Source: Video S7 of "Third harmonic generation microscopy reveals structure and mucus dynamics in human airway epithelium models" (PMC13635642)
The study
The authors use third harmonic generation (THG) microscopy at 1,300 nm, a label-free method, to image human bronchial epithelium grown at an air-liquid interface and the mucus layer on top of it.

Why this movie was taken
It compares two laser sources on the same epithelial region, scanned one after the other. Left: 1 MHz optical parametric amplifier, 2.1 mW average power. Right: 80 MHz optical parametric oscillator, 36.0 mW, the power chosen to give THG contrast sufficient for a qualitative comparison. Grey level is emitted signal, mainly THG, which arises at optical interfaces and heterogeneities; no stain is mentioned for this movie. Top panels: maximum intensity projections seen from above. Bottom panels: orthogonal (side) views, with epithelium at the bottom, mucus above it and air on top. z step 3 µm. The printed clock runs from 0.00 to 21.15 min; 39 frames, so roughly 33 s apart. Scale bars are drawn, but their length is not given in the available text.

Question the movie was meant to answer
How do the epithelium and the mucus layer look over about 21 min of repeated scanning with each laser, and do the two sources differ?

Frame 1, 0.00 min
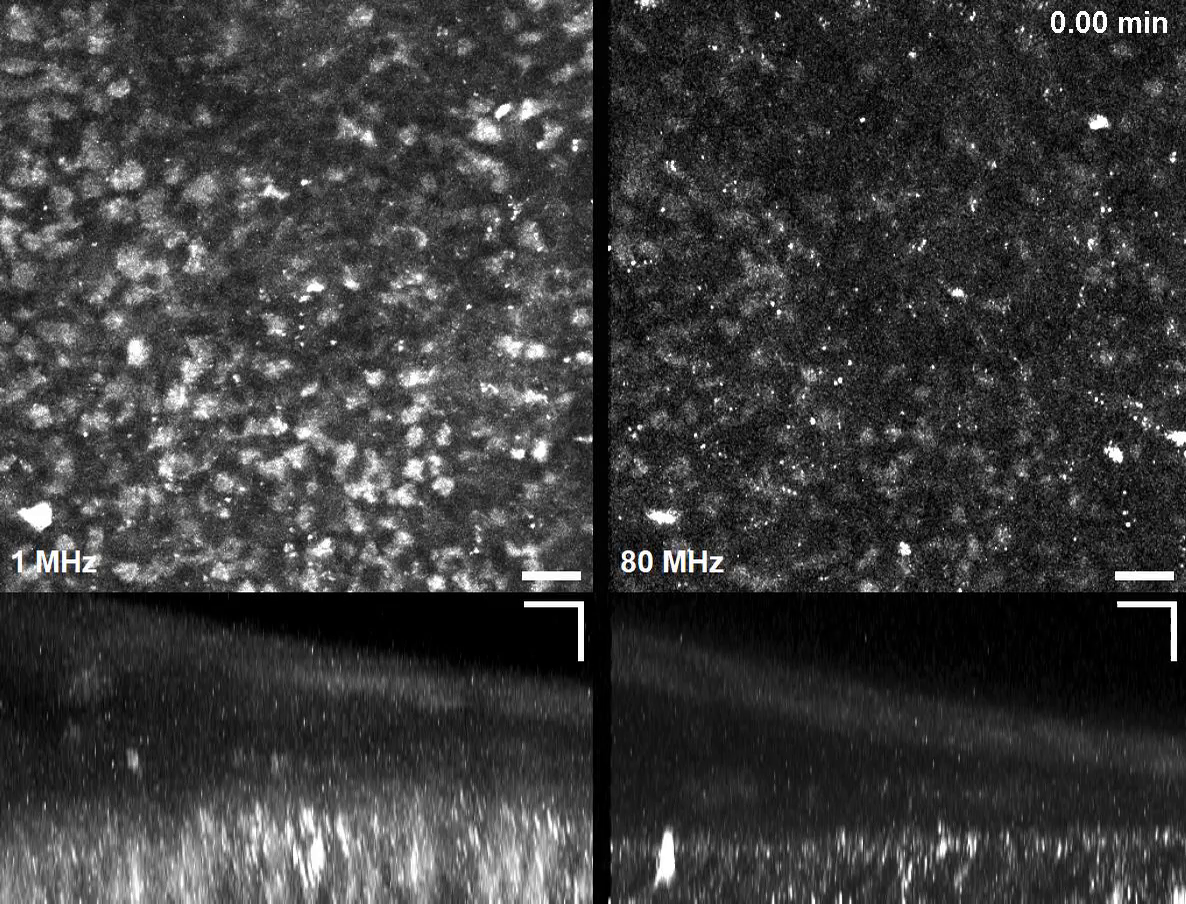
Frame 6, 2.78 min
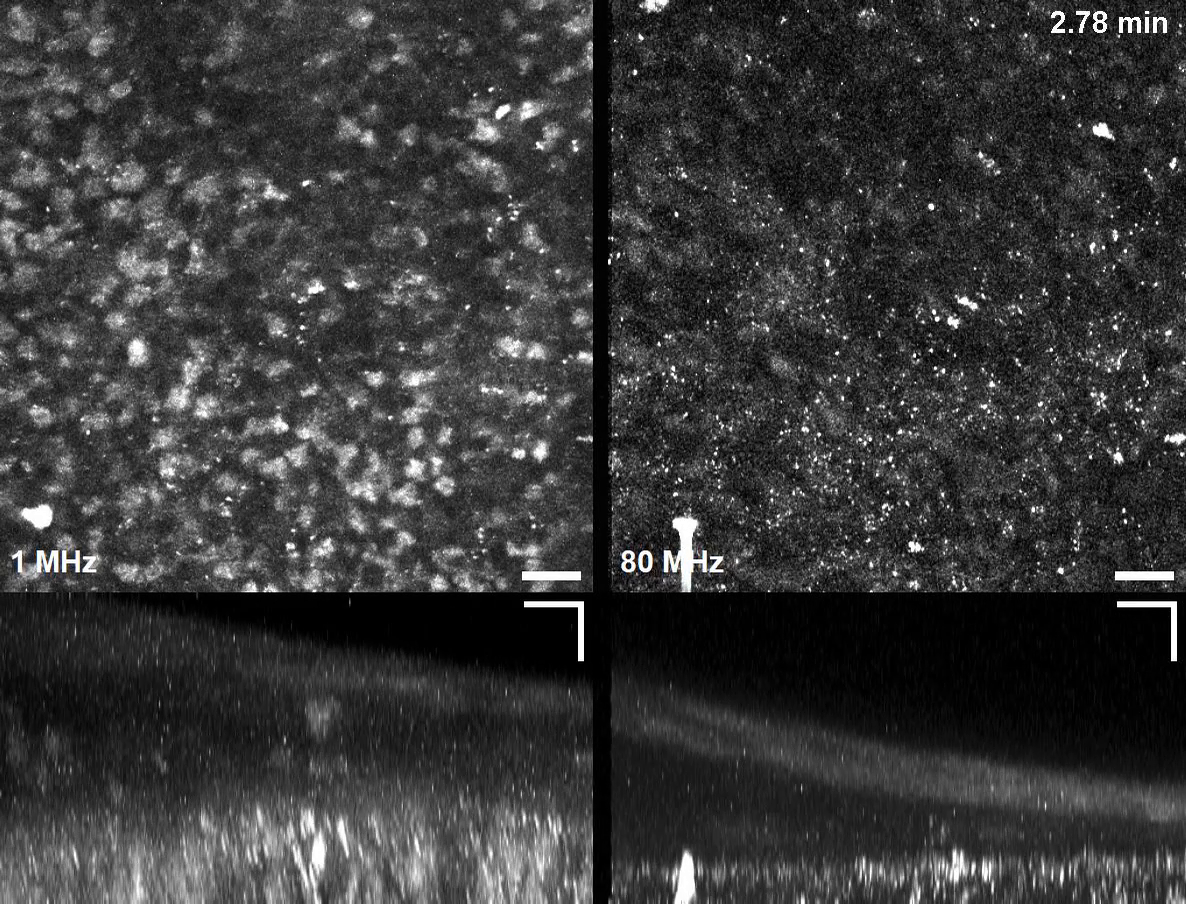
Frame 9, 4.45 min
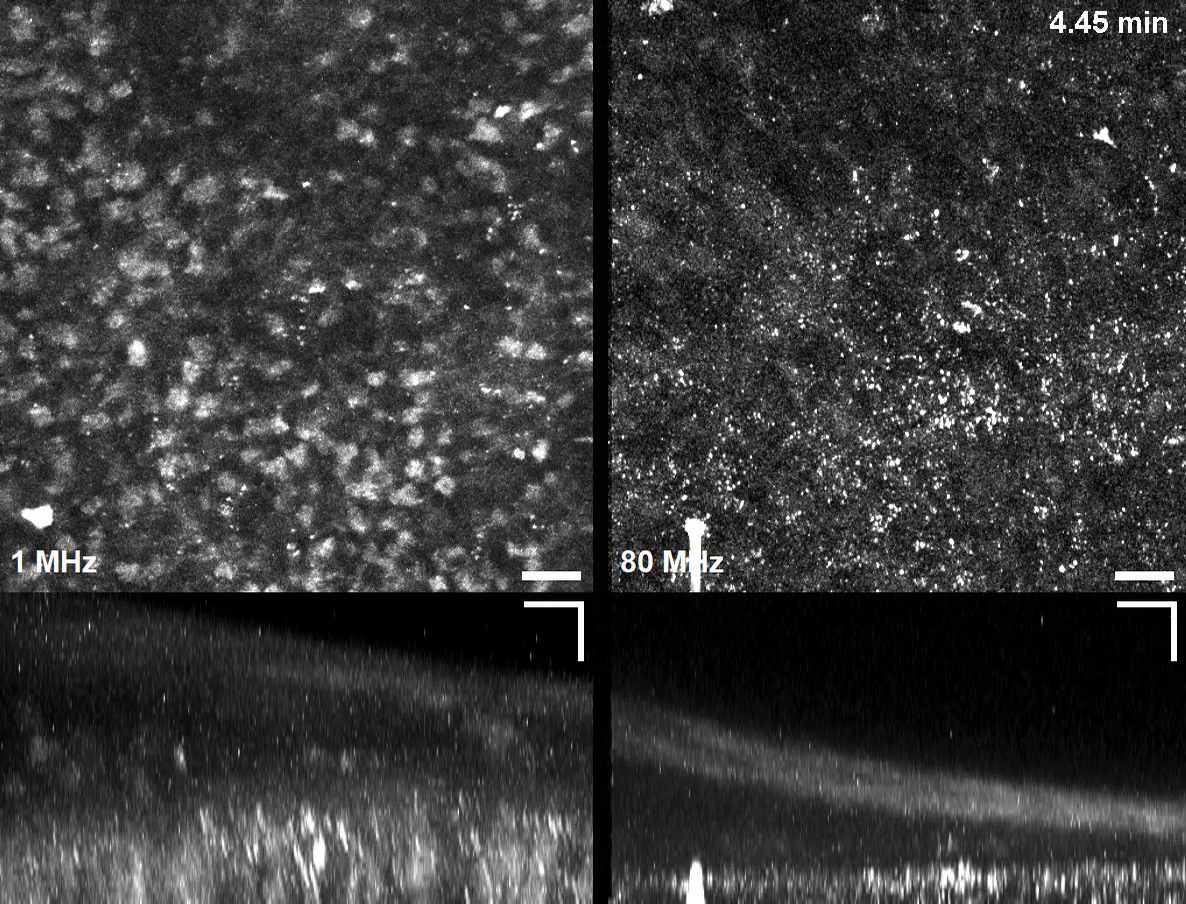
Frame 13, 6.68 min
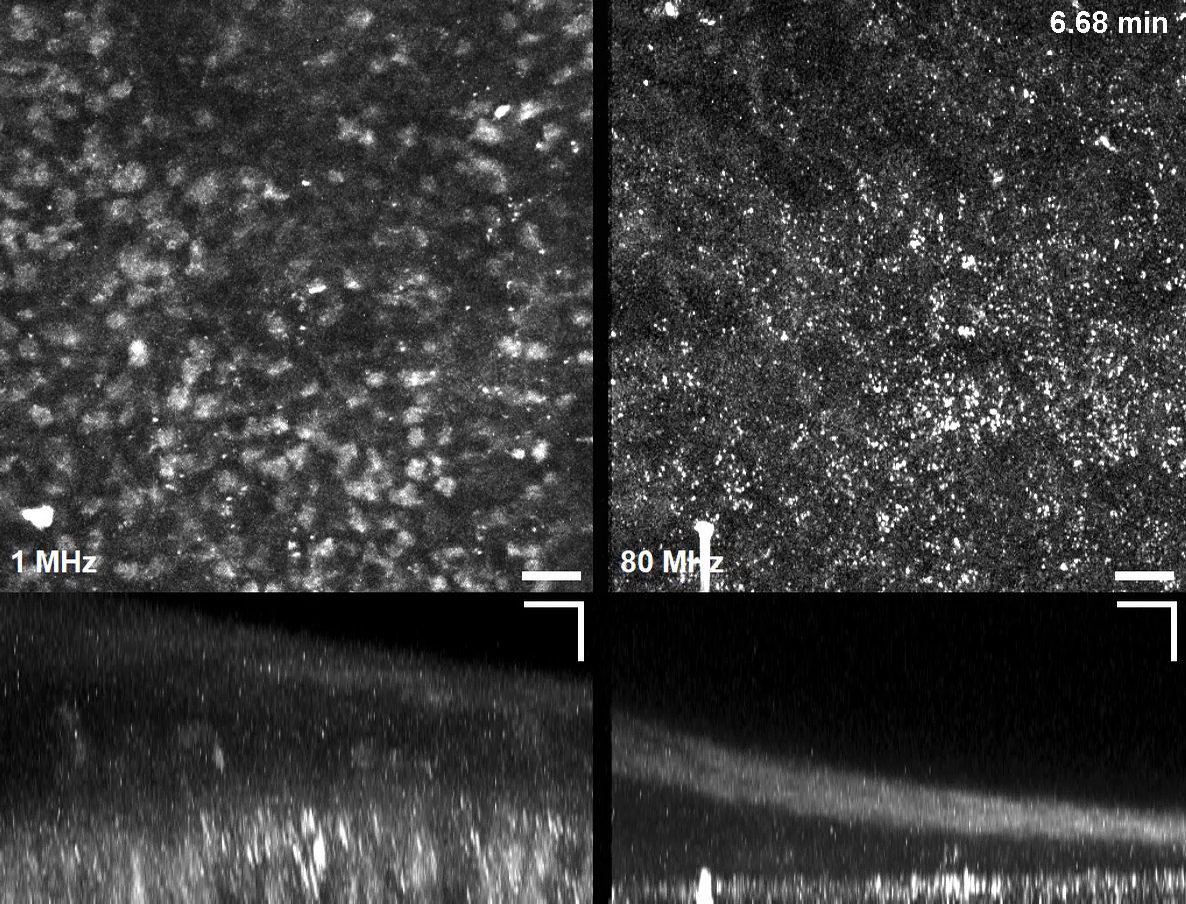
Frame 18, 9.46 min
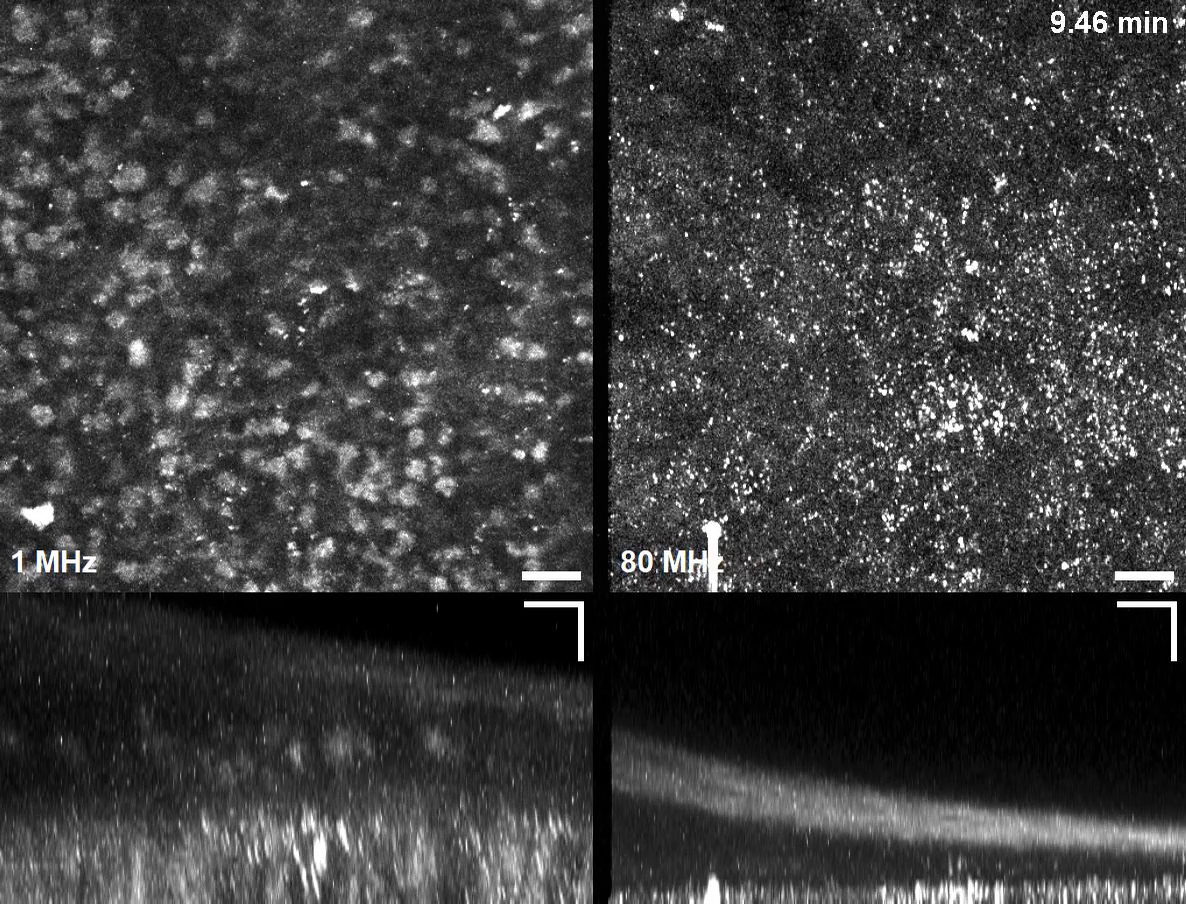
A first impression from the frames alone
Puncta appear in cell-sized groups and may be arrested cilia becoming visible. Seen: small bright puncta multiply from about frame 3 to frames 13-18. They group into patches about the size of a cell and leave neighbouring areas nearly empty. Many keep their places, while the softer cell-sized patches fade. No such bloom occurs in the 1 MHz series. Known: a cilium beating several times per second moves within the time of a slow scan, so its scatter is smeared, whereas stopped or clumped cilia would give fixed, sharp interfaces. Inference: the bloom could be a label-free readout of ciliary arrest, cell by cell. It would fit the still mucus here and the still cilia in the companion Video S8. Rival explanations are vacuoles, coagulated protein, condensed secretory granules, or sharper focus through thinner mucus.

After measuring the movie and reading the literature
Bright dots appear mainly because the tissue sinks
Bright dots that seem to switch on in the 80 MHz top view were probably mostly on the cell surface from the start, and come into view as that surface sinks about 20 µm into the thin slice being projected.

What decides this case is depth, and the direct test, re-slicing the raw stack along the cell surface, could not be run. The evidence is from one recording.

The dots are real in the 80 MHz top view: about 170 at first, 807 at frame 18, 423 at the end, while the 1 MHz view is flat; 60-73% are found again in the next frame. Grouping beyond a broad gradient is weak.

The side view shows that a dotted layer already lies along the cell surface in frame 1. That surface, with a piece of debris, sinks about 20 µm. In frame 1 the top view matches only the deepest rows of the side view; in frames 7-11 it matches the rows the surface has reached. Texture that follows the surface rises only from 33 to 40. The simplest reading is that soft cell bodies leave a fixed slab and the dotted surface enters it. I give this about 80% as the main cause.

Several checks were weaker or went against it. Local arrival of the surface did not predict local onset of dots (Spearman 0.37, p=0.26, 11 bins), although its exit predicted their loss (0.73, p=0.011). Only 1 of 4 quadrants fills first and empties first. Bright surface columns missing from the top view, 20 of 58 in frame 1 and 0 of 126 in frame 7, exceed chance by only 1-2 SD early on. By frame 8 the surface had brightened 1.33-fold and the tissue below 1.24-fold (all). Some new emission, as the authors propose, is therefore possible.

Ciliary arrest itself is supported by Video S8: beat-frequency power is present in 98 of 113 outer tiles but only 5 of 36 in the scanned square, all marginal. The still area exceeds the scanned square. It is one endpoint, so the order of arrest is unknown. Surface dots are already partly persistent between frames 1 and 2 (r=0.51), later 0.83; gradual stopping would give that rise, and so would slower drift. In another 1 MHz culture the surface is hazy and poorly persistent, which leaves room for arrest in the first scans; but this same field at 1 MHz had persistent surface texture.

The flat 1 MHz top view is not a control, as it samples about 20 µm below its surface. The paper shows the puncta in Fig. S6 as damage-associated emission, states z-drift correction for Video S4 only, and images from below, so thinner mucus should not sharpen the view. The cause of the sinking and the identity of the dots are untested. What remains is a caution: the early and late 80 MHz top views probably show different depths.

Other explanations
1. Cilia arresting during frames 3-18 and becoming visible: about 7% as main cause. For: arrest after exposure is real (Video S8: beat-frequency power in 98 of 113 outer tiles, 5 of 36 tiles in the scanned square, those 5 marginal); frame-to-frame persistence of apical dots rises 0.51 to 0.83, as gradual stopping would predict, but slower drift and better signal predict it too; in a 1 MHz recording of another culture (Video S2) the apical rows are hazy with low persistence, 0.20-0.30 against 0.6 deeper. Against: dots already visible and partly persistent at frames 1-2; arrest spreads over a roughly 310 µm disc, beyond the 200 µm scan; Video S8 is one endpoint with no time course. Earlier, at 1 MHz, this same field had persistent apical-band texture (lag-1 about 0.8), so fixed texture alone does not require arrest. Video S2 differs in donor, interval (1.2 min) and z step.
2. New damage-associated emission, coagulate or vacuoles: about 13% as main cause, likely some contribution. For: authors state it; the excess apical gain above. Against: dots present at frame 1, though damage in the first scan is not excluded.
3. Sharper focus through thinner mucus: unlikely; objective is below the insert.
4. Noise: rejected by spot retention.
5. The flat 1 MHz top view is not a clean control: its slab is about 20 µm below its surface, which stays put.

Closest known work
Nearest: PMC13635642 (source, opened): same recording; calls the change damage-associated emission; does not mention that the projected depth changes. What is left as new is only that caution.
PMC4208781 (opened, passages): rising punctuated endogenous fluorescence as a photodamage marker in brain tissue and cells; fluorescence, no cilia.
PMC4128758 (opened, passages): THG photoperturbation in fly embryos; cites intracellular THG increase in zebrafish; no cilia.
PMC5678121 (opened, passages): speckle-variance OCT maps active cilia and injury without labels in frog skin and mouse trachea; moving cilia are the bright ones.
PMC3553101 (opened, passages): micro-OCT shows cilia beating in human bronchial cultures; different contrast.
Five searches and one on THG of multiciliated cells returned no arrest-induced THG puncta among the hits shown.

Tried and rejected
Slab matching with the printed dashed strip: ambiguous; with free strip it favoured bottom rows and image rows about 320-520 for 80 MHz, so the strip used is inferred. Counting peaks in side-view columns: uninformative, counts flat in both moving and fixed bands because columns merge and saturate. Tilted-plane account: fails in 3 of 4 quadrants. 'Uniform' arrest in Video S8, claimed in my first version: withdrawn, 5 of 36 square tiles and 8 of 28 surrounding disc tiles keep some beat-frequency power. Overall brightfield SD did not separate arrested from beating areas. Noise and repeated frames rejected.

